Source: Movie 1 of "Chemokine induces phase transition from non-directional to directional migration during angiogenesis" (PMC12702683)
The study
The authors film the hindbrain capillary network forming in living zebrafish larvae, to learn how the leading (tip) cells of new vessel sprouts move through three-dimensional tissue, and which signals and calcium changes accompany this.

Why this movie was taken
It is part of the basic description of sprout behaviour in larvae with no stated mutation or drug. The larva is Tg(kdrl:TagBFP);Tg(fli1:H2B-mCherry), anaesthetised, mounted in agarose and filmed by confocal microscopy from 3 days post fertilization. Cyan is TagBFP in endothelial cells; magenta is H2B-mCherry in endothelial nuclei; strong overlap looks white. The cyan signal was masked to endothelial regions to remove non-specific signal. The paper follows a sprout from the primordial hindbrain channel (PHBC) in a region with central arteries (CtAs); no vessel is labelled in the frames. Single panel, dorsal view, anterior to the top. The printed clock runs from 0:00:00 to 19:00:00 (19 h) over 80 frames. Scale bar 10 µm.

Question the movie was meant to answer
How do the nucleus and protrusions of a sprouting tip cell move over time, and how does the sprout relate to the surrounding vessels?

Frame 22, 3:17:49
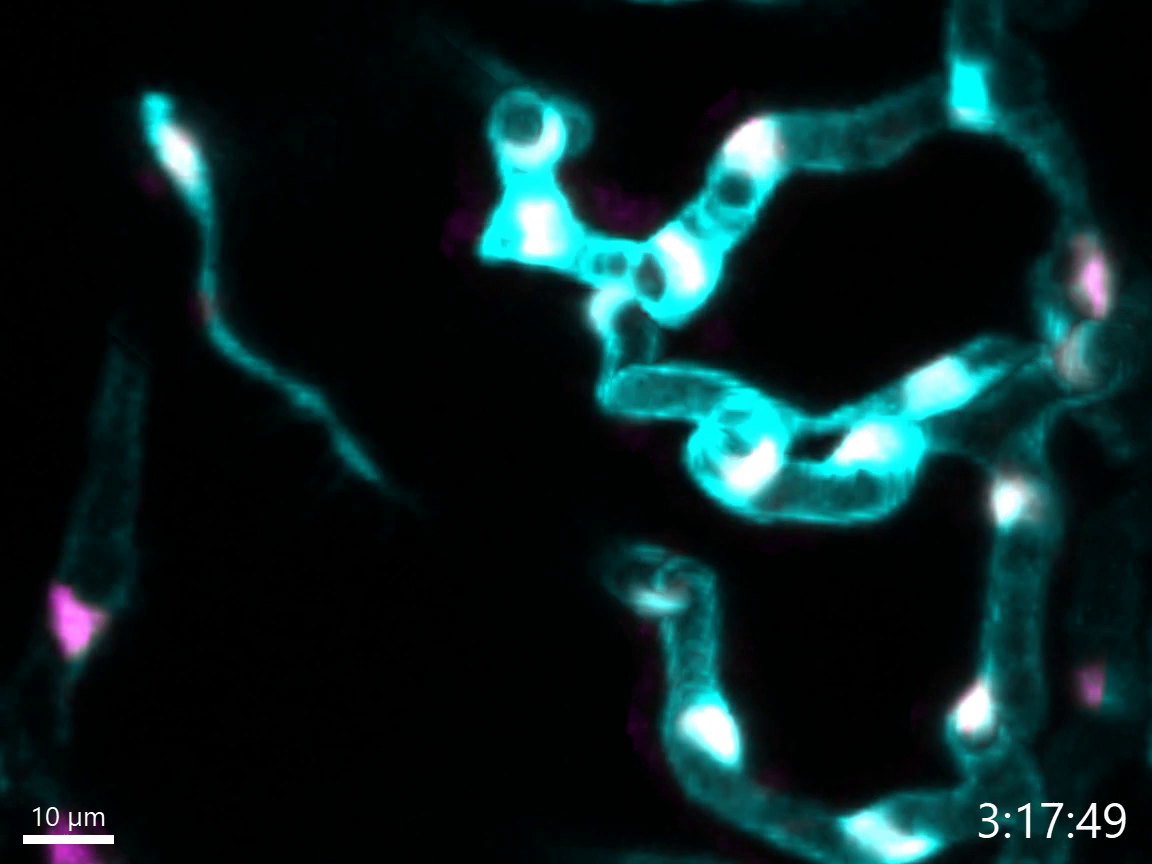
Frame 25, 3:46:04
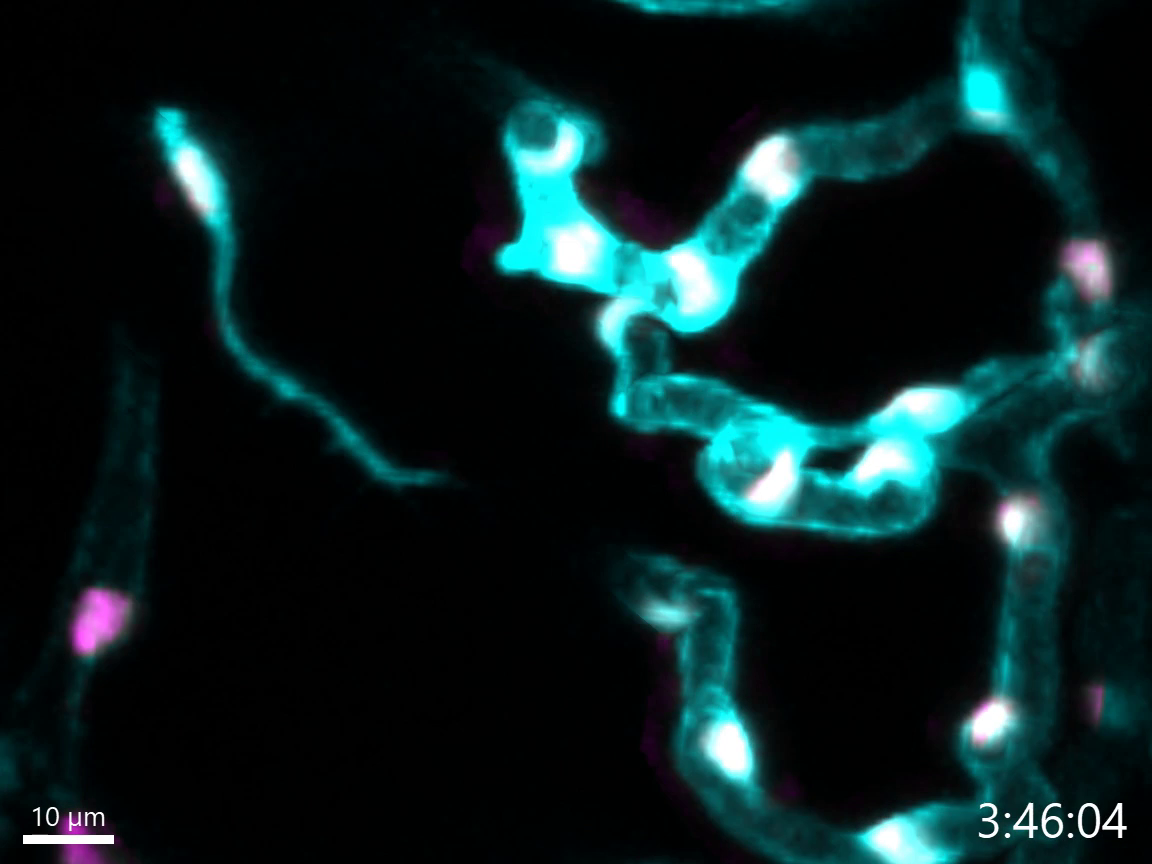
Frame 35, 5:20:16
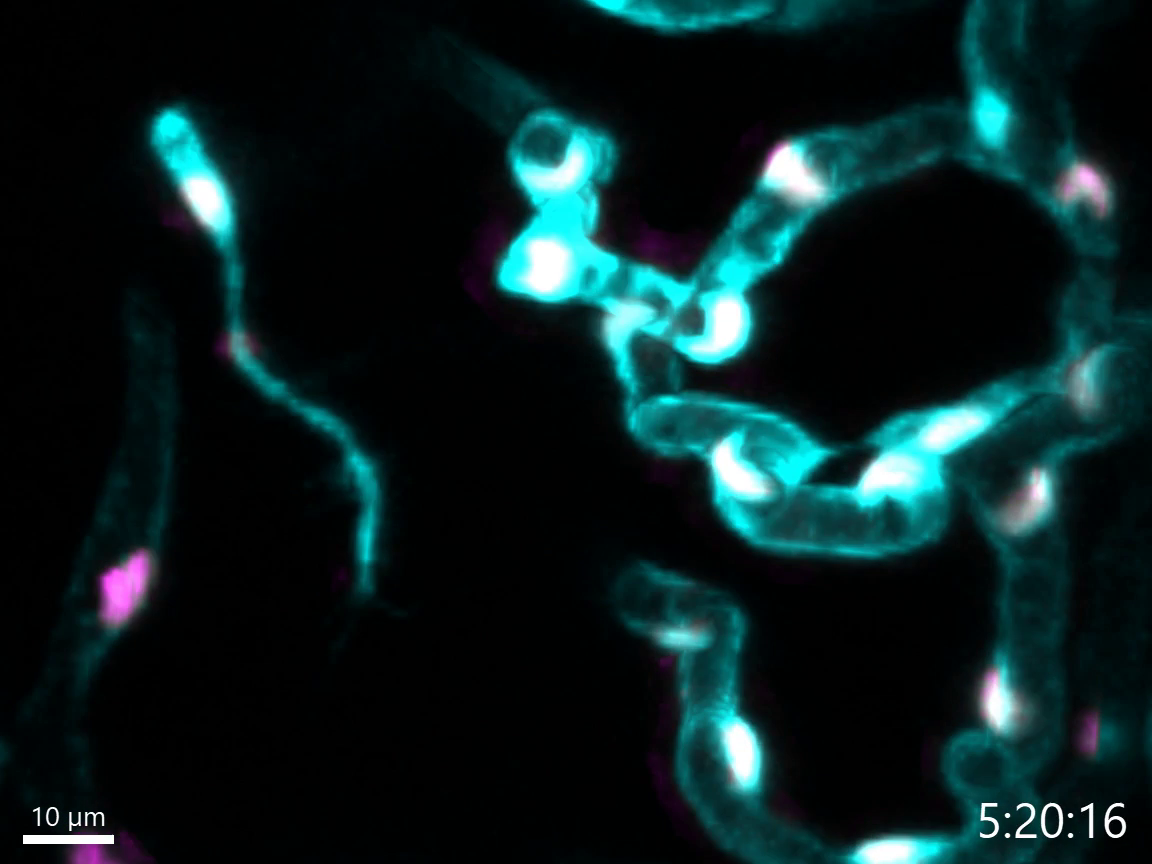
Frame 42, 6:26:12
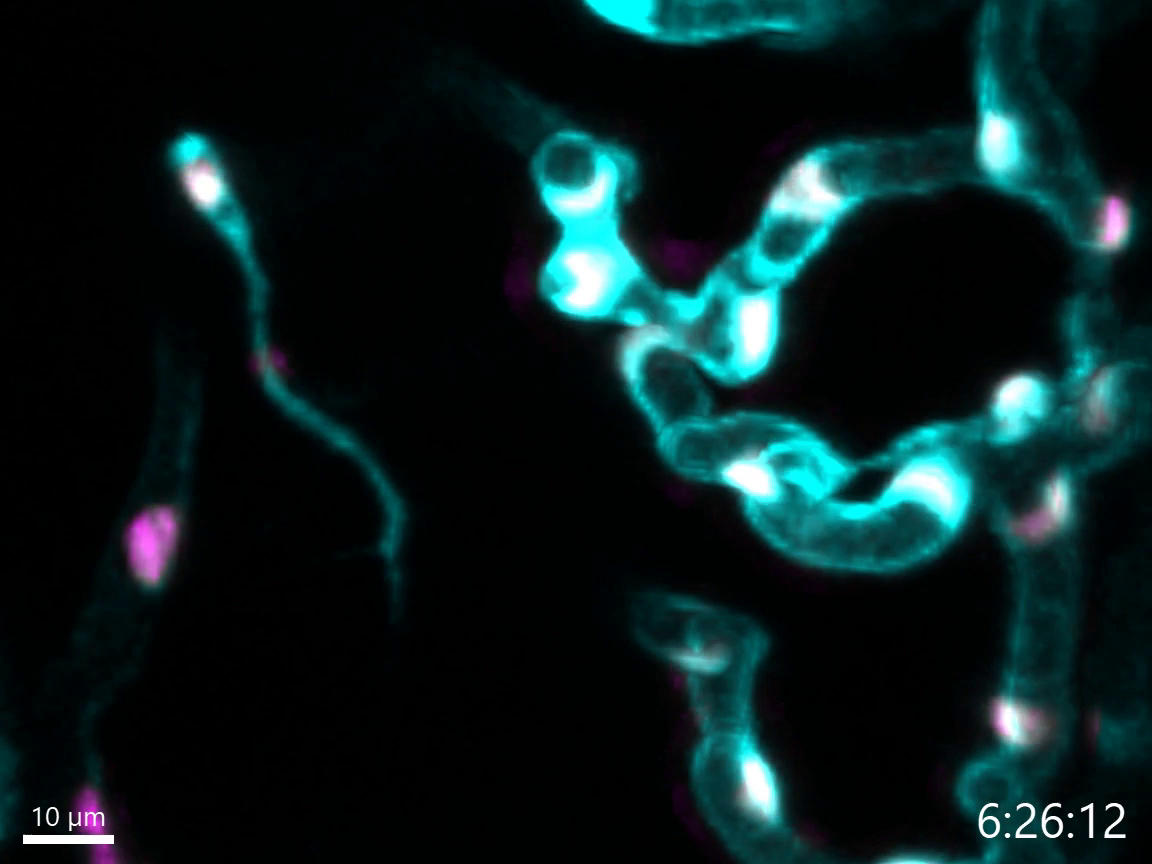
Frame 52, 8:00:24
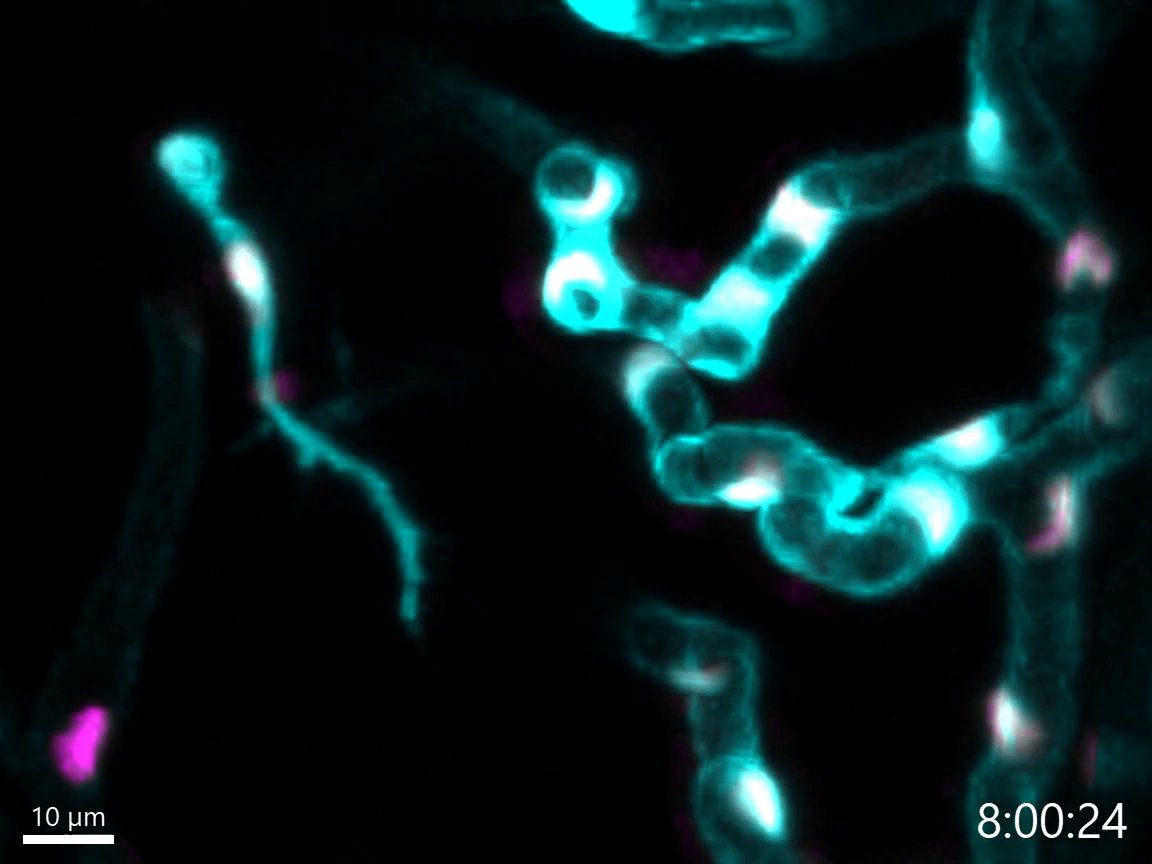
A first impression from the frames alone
One arm of a tiny vessel loop thins to a thread while a nucleus leaves the loop for the neighbouring tube. Frames: the arm bounding the small gap narrows from about 3:08. By 4:33-5:20 it looks like a thin strand beside a pointed, TagBFP-rich wedge. The loop nucleus nearest the sprout becomes a crescent, then shifts into the adjoining tube, where it spans that tube by about 9:06. The gap closes to a slit. The notes describe slit closure and a crescent nucleus, but not the arm thinning or the nuclear exit as linked. Known: zebrafish brain vessels can be pruned by endothelial cells moving from one segment into a neighbour. Inference: this may be pruning or merging of a very small loop, with the displaced cell reused next door. Overlapping tubes in a projection could imitate it.

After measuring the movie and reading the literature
Tiny brain vessel loop thins, recovers, nearly closes
In one very small vessel loop in a living zebrafish brain, one side shrank to a thread for about two and a half hours and then thickened again, while a nucleus moved from the loop into the next tube and the hole narrowed to a slit, so the movie does not show that side being removed.

What is missing comes first. This is one loop in one larva, seen in projection, without a junction marker, lumen marker or blood flow. Mechanism is therefore untested, and no other movie can repeat it.

The loop has a thick lower arm, a thinner upper arm and, on the left, a ring that looks like a tube seen end-on. Nucleus N1 lies on the ring, N2 at the right and N3 on the right part of the upper arm.

The visual claims mostly hold. The upper arm drops to a thread: its weakest cross-section falls from 255-472 in most early frames to 165 at 4:05 and 31 at 4:24, while the lower arm and regional mean do not fall with it. N1 moves round the ring as a crescent and into the neighbouring tube, with no second nucleus to confuse it. The gap goes from about 15 to just over 1 µm2.

The first reader missed that the arm comes back. The thread lasts about 2.5 h, is thicker by about 6:54, and by 8:10-9:06 the signal is in or above its starting range. N3, which came close to N2 as the arm thinned, moves back out before it refills. So the movie does not show a pruned arm.

The proposed link between thinning arm and departing nucleus is weak. N1 takes a 3-5 µm step as the arm collapses, but most of its entry into the tube, from 19.7 to 13.4 µm from N0, happens after the arm has begun to recover, and it later returns about 4 µm. N1 was never seen inside the thinned arm. The closure is not clean either: the gap was briefly small early on and re-opened, and a slit remains visible to about frame 78.

The best reading is reversible cell rearrangement in a very small loop whose arms draw together. Zebrafish gut veins already show loop removal by regression or by collateral fusion, narrow last extensions, and lumens that collapse and re-form. Brain work already shows nuclei leaving loop segments. The main rival is geometry: the loop rounds up and drifts, and late thickening could be overlap in depth. That fits the thin phase less well, since a full arm crossing the gap would still be visible from above.

The paper uses this movie for its tip cell. Fig. 1C includes part of the loop, unmarked, and Fig. 5 counts small loops without following them. What is left as new is one case in a new site. The last printed time, 19:00:00, should be about 12:24.

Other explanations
1. Completed pruning of the upper arm with its cell reused next door: about 0.07. For: a thread between separated nuclei is the published pre-detachment stage. Against: no detachment seen; signal returns to its starting range.
2. 3D rotation or coiling, with overlap in projection producing gap closure and late re-thickening: about 0.32. For: end-on ring, drift, loop rounding, early gap re-opening, no z-data. Against: a full-calibre arm crossing the gap would still show from above in frames 29-44, and the graded thread at 41-47 suggests refilling. An arm outside the imaged depth cannot be excluded. Strongest for frames 53-80.
3. Transient lumen collapse and re-opening from low or intermittent flow, nuclear movement coincidental: about 0.12. Supported by the poor timing match between N1's tube entry and the thin phase; flow not imaged.
4. Bleaching, masking or display artefact: about 0.02. The regional mean is flat across the drop; the authors' TagBFP mask could exaggerate a dim arm, but the thread is kept and returns.
5. The tube nucleus is a different cell: about 0.02; N1 is followed continuously and no second nucleus is seen there.

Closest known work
Nearest, opened: PMC4401649 (Lenard 2015). Zebrafish gut veins: 50 of 74 loops removed by regression, 14 of 74 by collateral fusion, likened to reversed intussusception; cells move to opposite sides leaving a narrow extension; lumen in transient unicellular segments collapses and re-forms. Same: thread, nuclei apart, recovery, gap narrowing. Left as new: only the site (hindbrain CtA region) and the order thread, recovery, near-closure in one loop, which I did not find in the passages read.
PMC3419171 (Chen 2012; opened): midbrain loop segments pruned by lateral migration; 37 of 45 nuclei moved to adjacent segments. Differs: segment lost.
PMC3795766 (Kochhan 2013; opened): eye vessel becomes partly unicellular, then detaches. Differs: ends in loss.
PMC6031709 (opened): brain pruning by migration, or with apoptosis in 8 of 55. Tracked nuclei here do not fragment.
Not opened, search result only: PMC8669669 (coalescent angiogenesis) and PMC4401640 (regression as anastomosis in reverse).

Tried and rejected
A fixed-threshold arm width read zero for the thread and was replaced by a background-subtracted integral that detects both thread and thick arm. The first N2 track jumped to N3 at frame 23; watershed splitting fixed this only until frame 39. Gap tracking failed in frames 28-43. Global dimming was rejected for the drop at 27-29. The claim that arm collapse and N1's tube entry are one linked event was narrowed after comparing their times. Movie 2 gave no matching event in sampled frames. Searches for reversible pruning and loop closure found nothing closer.

